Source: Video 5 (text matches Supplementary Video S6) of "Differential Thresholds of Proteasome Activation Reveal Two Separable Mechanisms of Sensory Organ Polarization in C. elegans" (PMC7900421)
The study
The authors film living C. elegans embryos by spinning disk confocal microscopy to ask how the sensory organs of the head take shape. The amphids (AM) are a left-right pair of sensory organs, each containing the dendrites of 12 sensory neurons.

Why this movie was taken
It shows AM neurons and epidermis together in unperturbed wild-type embryos (labelled N2), early lima bean to 1.5-fold stage. Green: VAB-10 marker, epidermis. Magenta: mir-124 promoter reporter (pmir-124), many AM neurons with their cell bodies and dendrites, plus a few other ciliated neurons. Panels: top, ventral view (an earlier phase than the bottom panels); bottom left, lateral view; bottom right, head-on view. White lines trace the epidermal edge; white arrowheads, when present, point to AM dendrite tips. Frames are maximum projections of z-stacks. The printed clock runs 00:00 to 00:40, apparently hours:minutes, about 2 min per frame. Scale bar 5 µm.

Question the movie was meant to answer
How do the epidermal edge, the AM dendrites and the AM cell bodies each behave over this period, and how are their positions related?

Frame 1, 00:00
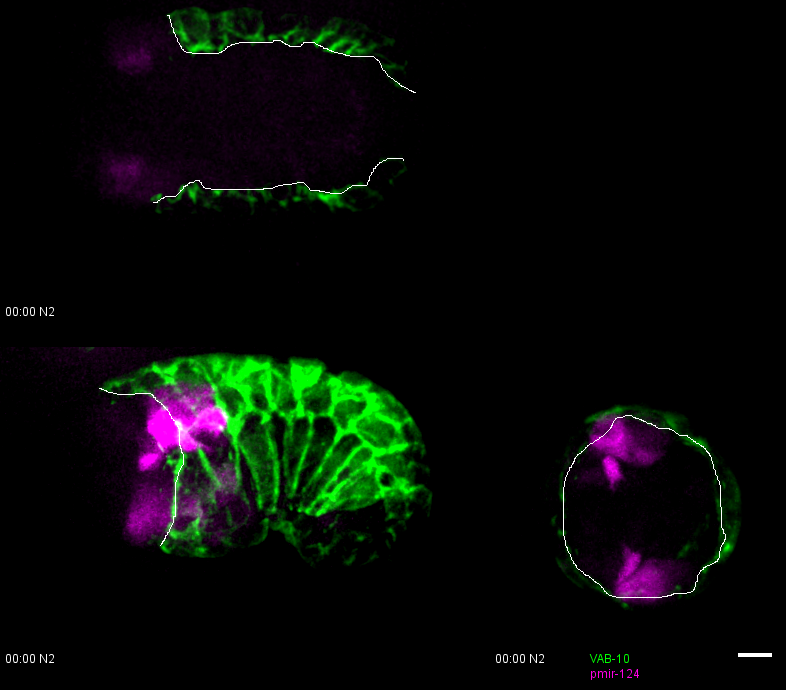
The head of this embryo is still open, with its epidermis only part way through wrapping the neurons beneath. VAB-10 marks the epithelial sheet, which spreads from dorsal toward the ventral midline and also forward over the head. pmir-124 reports many amphid neurons, twelve of which on each side will bundle their dendrites into one sensory organ opening near the nose. Earlier work indicates that amphid dendrite tips gather in a rosette, attach to the leading edge of the epidermal cell hyp5 and are carried forward as it migrates, while the cell bodies stay behind (PMC6400498). The movie tests whether tips and epidermal edge really travel together, and what the cell bodies do.

In the earlier-stage ventral view, the left and right epidermal margins remain far apart, leaving the ventral surface uncovered. Laterally, the sheet covers the back and flanks, and its front edge crosses the bright amphid cluster, so some neuronal signal lies ahead of the epidermis. Head-on, the edge rings a wide opening, with paired neuron groups near its rim. Each group sends a short, blunt lobe inward from its belly side, and a similar lobe lies below the main cluster in lateral view. These lobes need not be amphid dendrites: no arrowheads identify tips, and other ciliated neurons express the reporter. No long dendrite is evident yet, so most extension probably lies ahead.

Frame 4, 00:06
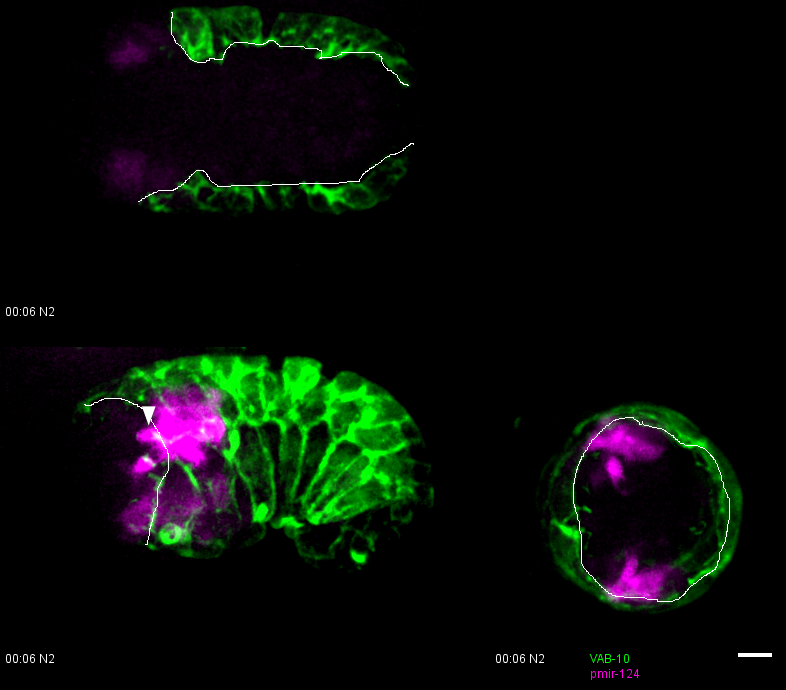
The head epidermis is advancing toward the nose while the amphid neurons begin to extend a distinct front. In lateral view, the VAB-10 sheet's edge moves roughly 2–3 µm forward from back to belly in six minutes, passing over more of the pmir-124 cluster. The cluster's rear stays almost in place, whereas its blunt front narrows into a short projection, marked from 00:04 as amphid dendrite tips. The cell bodies are therefore probably staying put as dendrites start to lengthen.

The front of the projection still lies about 3 µm ahead of the traced edge, so the epidermis seems to be catching up with it. This does not yet show towing: attachment may just be forming, the tips may have advanced on their own, or projection may blur their true depth. On the belly side, fine VAB-10 processes now reach ahead of the trace, so the line does not mark the outermost epidermal protrusions.

Head-on, the VAB-10 band thickens around an opening that barely shrinks, fitting forward spreading more than closure. In the earlier-stage ventral view, the margins converge by 2–3 µm near the front and by less than 1 µm at the rear, leaving the belly wide open.

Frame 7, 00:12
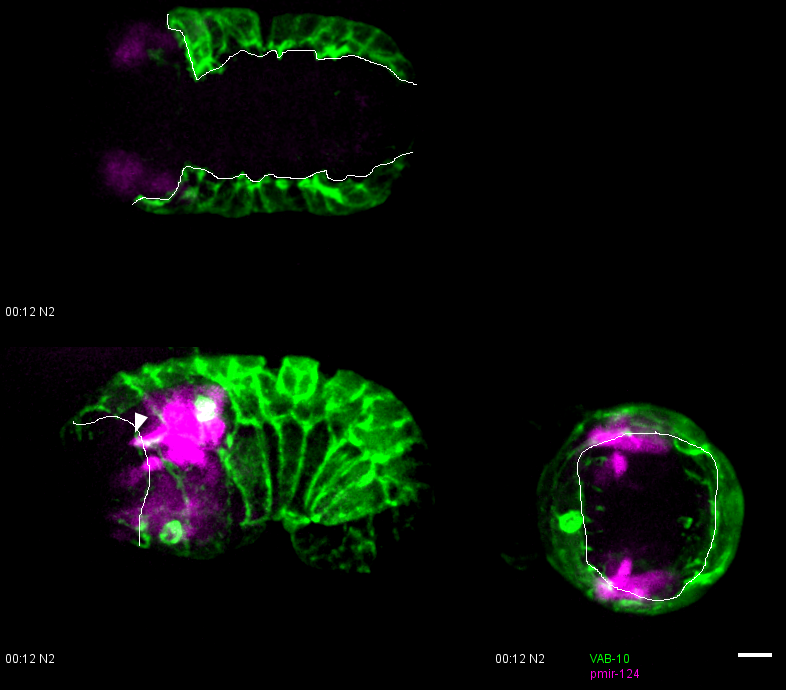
The epidermis has now nearly caught up with the amphid dendrite tips. In lateral view, the VAB-10 edge moves forward about 3 µm beside the amphid cluster, but only 1.5–2 µm nearer the belly. The front of the marked projection advances by no more than about 0.5 µm, so its lead falls from about 3 µm to 1–1.5 µm. The rear of the pmir-124 cluster hardly moves, so the cell bodies still appear anchored.

The traced edge and the tips are therefore not yet moving together. That does not rule out attachment, because VAB-10 signal already runs along the dendrite projection to its front, ahead of the trace. Contact may exist or be forming, although projected overlap cannot prove it.

Head-on, the opening loses about 15% of its area and the rim covers more of the neuron groups: inward closure now accompanies forward spreading. On the belly side, several fine VAB-10 processes reach into the opening. In the earlier-stage ventral view, the margins converge by 2–3 µm along most of the flank while the rear lags. Epidermal cells there probably crawl inward over neighbouring neuroblasts, the known substrate for ventral enclosure.

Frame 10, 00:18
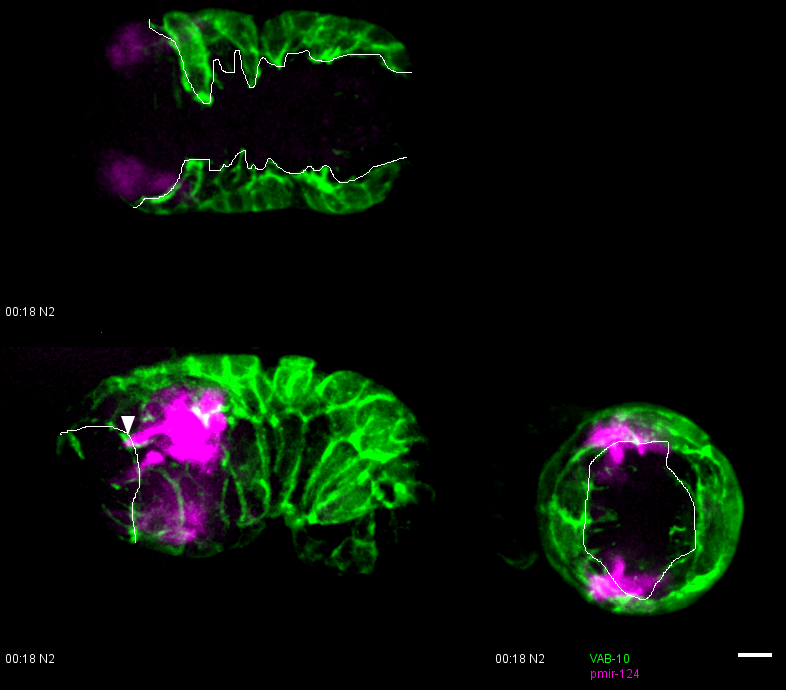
The epidermis has reached the amphid dendrite tips, and the two now advance almost in step, the first behaviour here that fits towing. In lateral view, the VAB-10 edge closes most of its remaining gap by 00:14. Edge and marked tips then move forward together by only about half a micron, a small shift that does not prove attachment. Meanwhile, the rear of the pmir-124 cluster stays put and its front becomes a clearer process, so the dendrites are lengthening between moving tips and nearly stationary cell bodies. The epidermis instead passes right over a separate pmir-124 lobe on the bundle's belly side, leaving it about 2 µm behind the edge. The advance is therefore selective for the amphid tips rather than a general forward sweep of neurons.

Head-on, the opening loses about a third of its area, mostly after 00:16 and mostly from the dorsal side. A small new pmir-124 projection appears dorsal to one lobe, at the rim.

In the earlier-stage ventral view, a front epidermal cell on one flank stretches 3–4 µm toward the midline. Faint VAB-10 streaks already lie ahead of it at 00:16, and smaller points form behind it and opposite. These resemble the actin-driven protrusions that leading cells are known to use in ventral enclosure.

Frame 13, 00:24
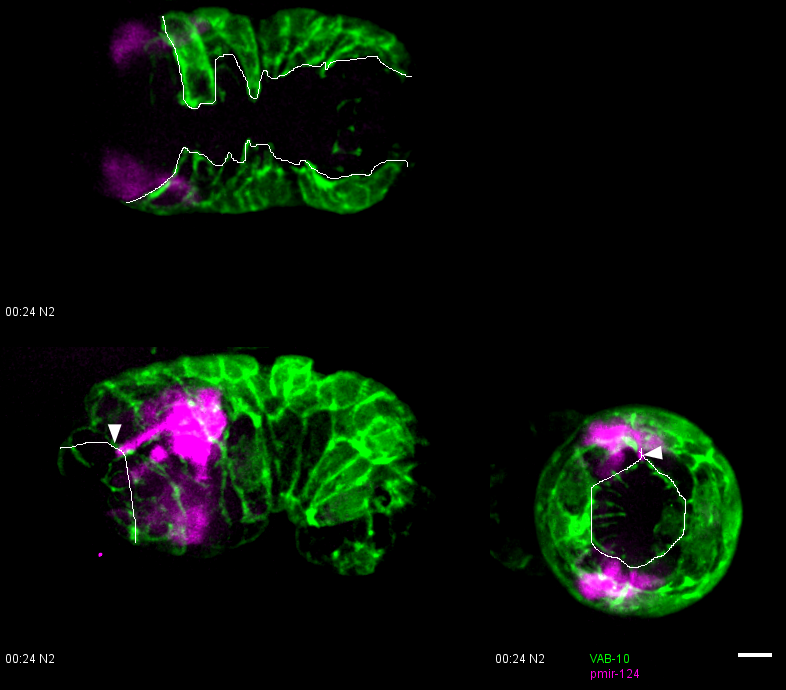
The amphid dendrites are now clearly stretching, with their tips and the epidermal edge moving as one. In lateral view, the marked tips advance steadily by 1–2 µm toward the nose and a similar distance bellyward, and the adjacent VAB-10 edge keeps pace. The rear of the pmir-124 cluster stays put, so the projection becomes a thinner, straighter process, as expected if moving tips draw it out from anchored cell bodies. The edge near the belly barely advances, so the coupling is local. This strengthens the case for towing, though co-movement cannot show which tissue pulls.

Head-on, the opening loses roughly 40% of its area, nearly all by 00:22. The marked tip sits in a notch of the rim. Earlier work found amphid tips in a similar indentation of the hyp5 leading edge (PMC6400498); the attached bundle may locally resist the advancing sheet.

In the earlier-stage ventral view, two epidermal cells on one flank and points opposite them reach inward, narrowing the front gap by over 2.5 µm while the rear margins lag. This resembles the known leading-cell pairs that begin ventral enclosure. Separate VAB-10 spots now appear at the midline between the rear margins, so some VAB-10-positive cells there are not part of either flank's advancing edge.

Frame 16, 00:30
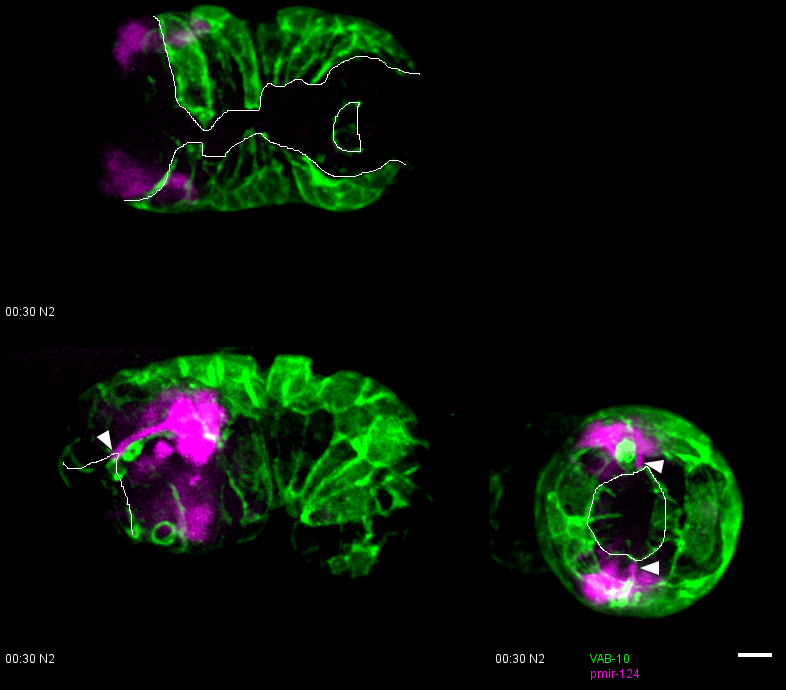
The epidermis is narrowing the head opening with the amphid tips at its rim, while the dendrites extend more slowly. In lateral view, the marked tips and adjacent VAB-10 edge shift together about 0.5 µm noseward and 0.5–1 µm bellyward as the rear of the pmir-124 cluster stays put. The bundle now bows along its length, so it is not simply a taut cord; neighbouring cells may bend it. A VAB-10-positive strand runs along its belly side, and a ring-shaped structure lies beside it. These could be amphid glia or an epidermal cell enclosing a dying neighbour, and the marker cannot distinguish them.

Head-on, the opening loses somewhat more than a quarter of its area, nearly all by 00:26, then pauses. The opposite bundle is marked too from 00:26, near the rim, so the tip–edge association is probably bilateral.

In the earlier-stage ventral view, a front epidermal cell advances over 3 µm and tapers, leaving a gap of 2–4 µm. Its neighbours fill the pocket behind it, while the rear margins barely move, so enclosure is proceeding front first. The VAB-10 spots at the rear midline join into the outline of what look like two adjoining cells, an island between the flanks whose identity the marker does not give.

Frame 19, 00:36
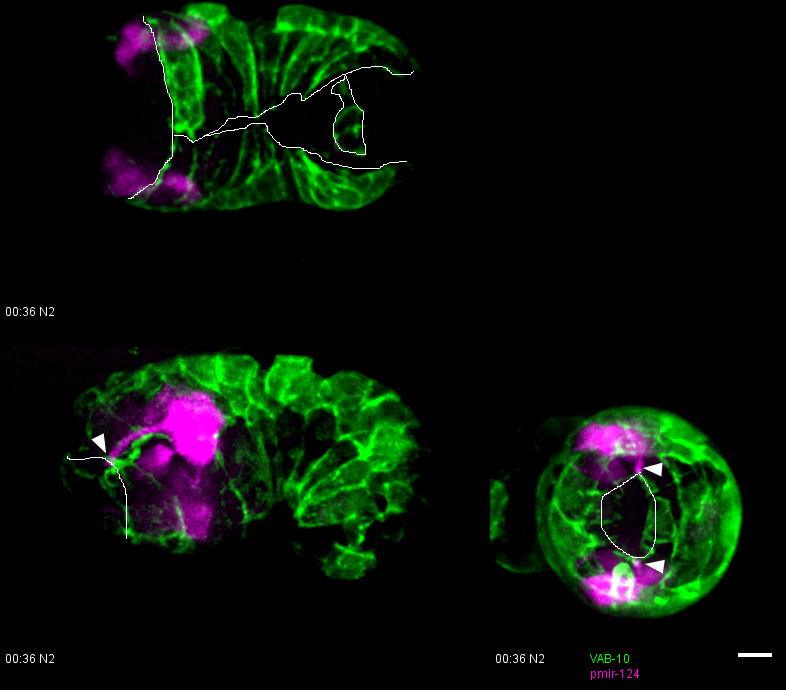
The amphid tips keep creeping forward at the epidermal rim while the cell bodies stay behind, so the dendrites still lengthen slowly. In lateral view, the marked tips move about 0.8 µm noseward and 0.5–1 µm bellyward, little different from the previous six minutes, and remain at the VAB-10 edge. The rear of the pmir-124 cluster holds still. The belly-side edge now also advances by nearly 1 µm, so forward spreading is no longer so local. The bundle stays bowed. A separate VAB-10 ring near the belly, visible since 00:28, breaks up or leaves the projection, leaving its identity unresolved.

Head-on, the opening resumes closing, losing roughly 40% of its area. Its dorsal and ventral margins approach each other most, leaving an opening elongated between left and right with a tip near each end. The bundles may locally resist inward closure.

In the earlier-stage ventral view, opposing front cells meet at the midline by 00:32. By 00:36 the traced gap behind them shrinks to a slit, though VAB-10 is faint there; the rear stays open. Cadherin junctions, known to join epidermal cells at such contacts (PMC13072950), probably seal this seam. The VAB-10 island at the rear midline brightens severalfold and sends an extension toward one flank.

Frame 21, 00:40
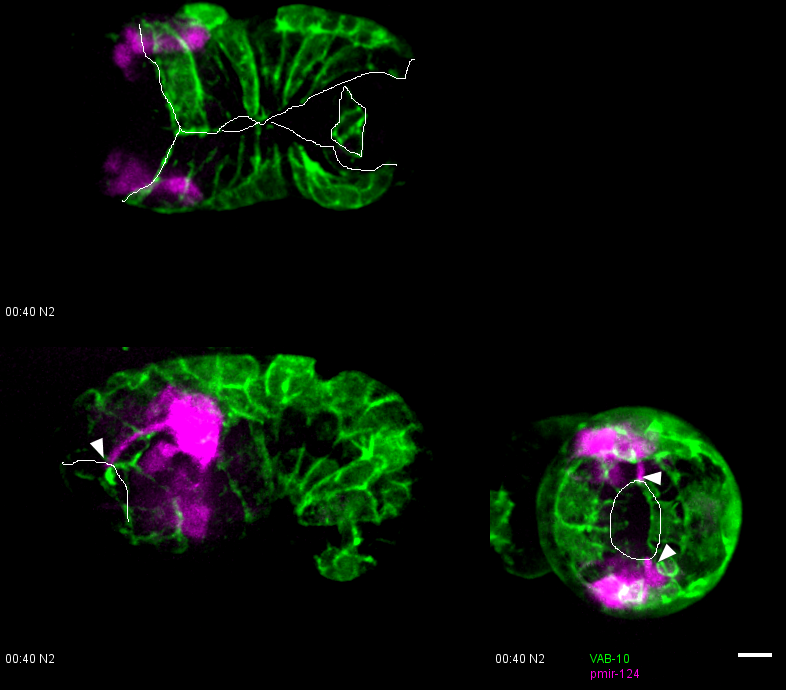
The epidermis is closing the belly from front to rear, while the head now changes little. In the earlier-stage ventral view, opposing cells meet at a second midline point, leaving a narrow lens-shaped gap between this contact and the first. Closure is thus not a simple continuous zipper, and the pocket's extent is uncertain because VAB-10 is faint there and the trace at 00:38 is much wider. Just behind the new contact the gap narrows by 3–4 µm, but by less than 1 µm at the far rear. Known pocket closure uses a contractile actomyosin ring, but these markers cannot show it. The VAB-10 island at the rear midline keeps brightening within the opening.

Laterally, the marked amphid tips shift by 0.3 µm or less noseward and about 0.5 µm bellyward, staying at the edge. The belly-side edge and the rear of the pmir-124 cluster hold still, so the cell bodies remain behind.

Head-on, the opening is little smaller overall, and its traced outline swings larger at 00:38 and back, so its changing shape says little about whether the bundles resist closure. Both tips stay near the rim. Overall, the edge reached the tips and then advanced with them away from anchored cell bodies. That fits towing, but proving it requires perturbing the attachment or the epidermis.

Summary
The head of this wild-type embryo assembles its amphids while the epidermis closes over it. At 00:00 the VAB-10 sheet covers the back and flanks, and some pmir-124 neuronal signal lies ahead of its edge. By 00:12 the sheet is within 1–1.5 µm of the amphid tips, and it reaches them by about 00:18. Tips and adjacent edge then move together, and by 00:24 a distinct dendrite bundle spans the distance from the tips to nearly fixed cell bodies. Between 00:12 and 00:40 the tips move about 4–5 µm noseward and 3–4 µm bellyward; after 00:24 they gain only about 1.5 µm noseward. Head-on, the opening loses roughly 85% of its area. In the separate, earlier-stage ventral view, front epidermal cells stretch inward and meet by 00:32, and a second contact forms behind them by 00:40, with the rear still open. Earlier work supports carriage of the dendrite tips by attached epidermis (PMC6400498); these frames fit that model.

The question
The movie answers the positional question clearly for the laterally viewed amphid, and the mechanism only partly. The epidermal edge advances first and catches the tips (00:00–00:18). The tips then stay at the adjacent edge as both travel noseward and bellyward (00:24, 00:30, 00:40), while the rear of the cell-body cluster shifts by no more than about 1 µm. The dendrites therefore lengthen between moving tips and anchored cell bodies. A neighbouring pmir-124 lobe is not carried along: the edge passes over it by 00:18 and it ends 2–3 µm farther back than it began, so the movement is selective for the amphid tips. Head-on, marked tips also stay near the rim, bilaterally from 00:26. Co-movement cannot show which tissue pulls, or prove attachment. In other work, blocking epidermal migration with *elt-1* RNAi stopped dendrite extension without preventing the rosette (PMC6400498). Fine VAB-10 processes extend ahead of the traced edge from about 00:04, by up to 4–5 µm on the belly side, so the trace does not mark the outermost epidermal protrusions.

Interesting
The amphid bundle is straight at 00:24 but bowed at 00:30 and 00:40, as its tips turn bellyward. Neighbouring cells may bend it, or it may grow faster than it is pulled. The bowing is clear; its cause is a guess. Laser-cutting the bundle and measuring recoil would test its tension.

Round or ring-shaped VAB-10 structures appear near the belly at 00:06–00:16 and again at 00:28–00:34, beside the bundle at 00:30 and near one tip at 00:40. They could be epidermal cells engulfing dying neighbours, or rounded cells or glia. I have low confidence in any identity. Glial and engulfment markers, and *ced-3* mutants lacking most cell deaths, would discriminate.

In the ventral view, a VAB-10 island appears between the rear margins as spots from about 00:18, becomes a two-cell outline by 00:28 and brightens to 00:40. It may be posterior epidermal cells rising into the projection or turning on the marker; lineage tracing would identify it.

Also in the ventral view, cells of one flank reach farther inward at 00:24, and the seam at 00:40 lies about 3 µm off the midpoint between the amphid clusters. One side may lead enclosure, but embryo tilt could explain this; confidence is low to moderate. Comparing many embryos in tilt-corrected volumes would tell.

